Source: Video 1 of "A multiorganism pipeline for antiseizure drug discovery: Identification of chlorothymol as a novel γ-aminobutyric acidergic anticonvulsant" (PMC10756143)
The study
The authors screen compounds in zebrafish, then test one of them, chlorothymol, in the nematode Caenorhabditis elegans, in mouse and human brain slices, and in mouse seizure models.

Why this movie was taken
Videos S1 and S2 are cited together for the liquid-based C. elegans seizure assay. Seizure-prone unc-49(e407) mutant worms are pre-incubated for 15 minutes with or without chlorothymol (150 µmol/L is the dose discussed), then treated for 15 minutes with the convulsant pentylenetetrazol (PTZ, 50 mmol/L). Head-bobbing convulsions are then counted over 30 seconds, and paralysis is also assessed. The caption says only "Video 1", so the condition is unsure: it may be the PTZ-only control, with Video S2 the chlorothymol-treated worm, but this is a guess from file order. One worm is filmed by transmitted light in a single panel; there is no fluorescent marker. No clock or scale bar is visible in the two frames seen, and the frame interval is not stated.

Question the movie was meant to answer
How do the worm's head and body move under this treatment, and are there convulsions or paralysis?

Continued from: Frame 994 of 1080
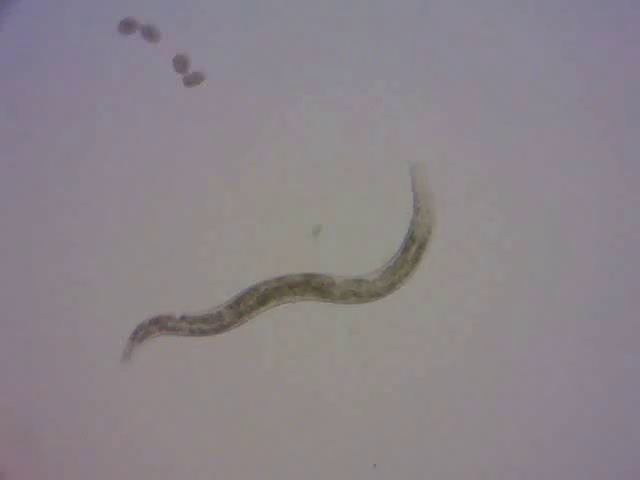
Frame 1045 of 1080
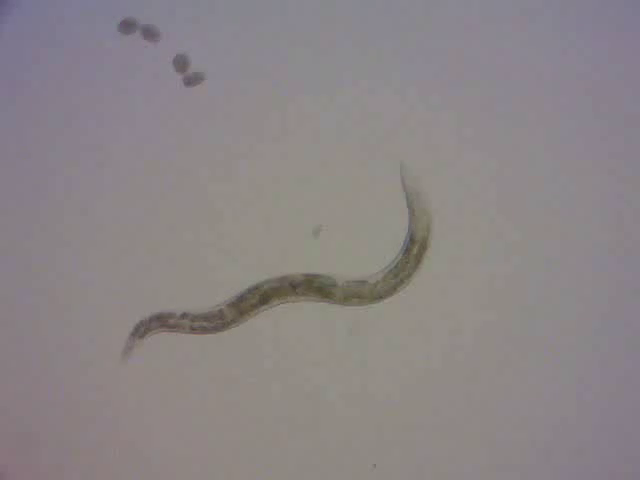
The worm's front muscles still hold the C-shaped bend, the active turn slows sharply, and the head keeps making small retractions. The head tip first reaches out by about a third of a body width, then creeps further toward the inner side, netting roughly a third of a body width of turn in about 1.4 seconds at the assumed speed. Midway, the pharynx pulls back against the gut by about a fifth of a body width and slides out again; at the end a second, smaller pull begins. They are about 0.8 seconds apart. The early reach also coincides with the blurred tip becoming sharper, so tilt contributes to it.

Because the bend persists and tightens slightly rather than recoiling, weak cholinergic drive to the inner neck muscle probably continues, with brief co-contractions of head muscle on top. Without UNC-49, poor relaxation of the opposing muscle could limit the turn and favour such pulls.

The rear trunk rises only slightly more and the tail hook stays rounded, so the front bend is not spreading as a swimming wave. This is a sustained posture with intermittent small head bobs, not complete paralysis.

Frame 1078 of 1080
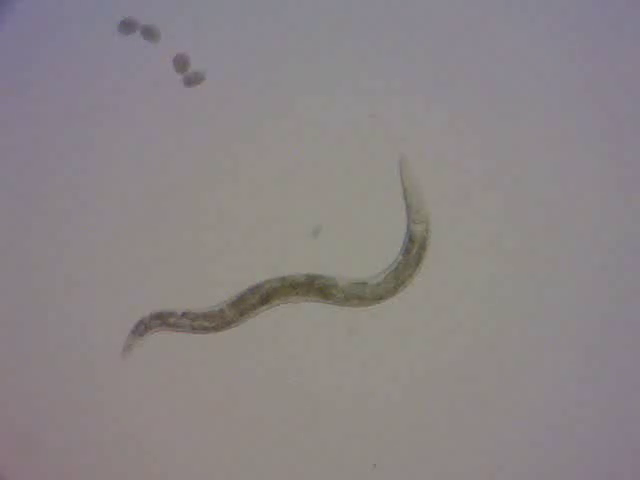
The worm finishes one more small head cycle: the neck turns in a little, then eases off as the head slides out. The tip first turns inward by about a quarter of a body width, then returns to its earlier line while reaching outward by a similar amount, all within about 0.9 seconds at the assumed speed. The pharynx is drawn back against the gut at the start and moves forward during the return, reopening the sharp pale gap, so part of the reach is a true extension along the axis; tilt into focus may add some. Brief contraction followed by elastic recoil is probable, though weak contraction of the outer muscle could also bring the tip back.

The C-shaped bend, trunk and tail hook hold, so no swimming wave follows. Over the whole movie, slow turns, one whole-body jerk and many small in-and-out head movements come from the front and neck, while the rear mostly keeps its posture after the jerk. That combination resembles the head bobbing with a paralysed rear that PTZ causes in unc-49 worms (PMC6200019). It leans toward an unprotected worm, but one worm of unstated treatment, with movements this small, cannot decide.

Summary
In *C. elegans*, cholinergic motor neurons contract body-wall muscle on one side while GABA relaxes the other through UNC-49, so bends can travel along the body. This worm, probably an unc-49 mutant, shows weak motor output with no swimming, and repeated small head retractions. Times assume that 1080 frames span 30 seconds; ordinary 30-frame playback would make it 36.

For about 7 seconds the bends creep tailward and fade: the neck bend moves back by more than a body width while first keeping its depth, so this is a very slow, dying wave as well as relaxation (frames 1–265). The body straightens in a quick step, stays straight for about a second, then abruptly regains its bends at about 9 seconds (frames 271–319). The bends deepen in place, and from about 12 seconds the head bend eases while the trunk bends deepen slowly. The rear hardly moves from about 15 seconds. Around 26–28 seconds the neck muscles bend the front into a C (frames 934–994), which largely holds to the end.

Throughout, the pharynx draws back toward the gut by about a tenth to a third of a body width and slides out again, roughly 20 times. These are clear from about frame 380 and uncertain before.

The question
The head turns slowly, and one abrupt whole-body jerk interrupts otherwise held bends (frames 313–319). The head also makes repeated small extensions and retractions along the body axis, often about 0.8 seconds apart (for example frames 725–790 and 963–1047). That is how a head bob is defined in this kind of assay, and three in a row count as convulsing (PMC6200019). The worm therefore probably convulses weakly at the front, with a nearly immobile rear. Complete paralysis is excluded. The retractions are small, and tilt of the head contributes, so the exact count is not firm.

The treatment remains unknown. Head bobs with a paralysed rear are the PTZ phenotype of unc-49 worms, so this movie may be the PTZ-only control. Video 2 supports this without proving it: its worm sends about five slow, deep bending waves from the head to mid-body over a similar number of frames, its rear third stays nearly straight, and no similar in-and-out head movement stands out. More coordinated movement in PTZ was also seen in unc-49 worms protected by ethosuximide (PMC6200019).

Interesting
1. The worm straightens quickly, holds, then regains its bends between one video picture and the next, near their former places (frames 271–319). A burst may have recruited many segments together, or a transient co-contraction may have held the body straight and then ended. The body measures about 3% shorter than at the start and slightly wider while straight, which favours co-contraction, but rolling weakens this. High-speed calcium imaging of muscle on both sides would separate them.

2. The head retractions are quick going in and slower coming out, and persist while the trunk is still (frames 541–676). Brief co-contraction of head and neck muscle followed by recoil is my guess. Silencing head motor neurons optogenetically, or restoring UNC-49 only in head muscle, would test it.

3. The early bends travel tailward far more slowly than in Video 2, and the late neck bend does not spread rearward (frames 967–1045). Bend-sensing coupling between motor neurons may be weak, or rear muscle may respond poorly; the cause is a guess. Bending the front in a microfluidic channel while imaging rear neurons and muscle could separate these, with and without PTZ.

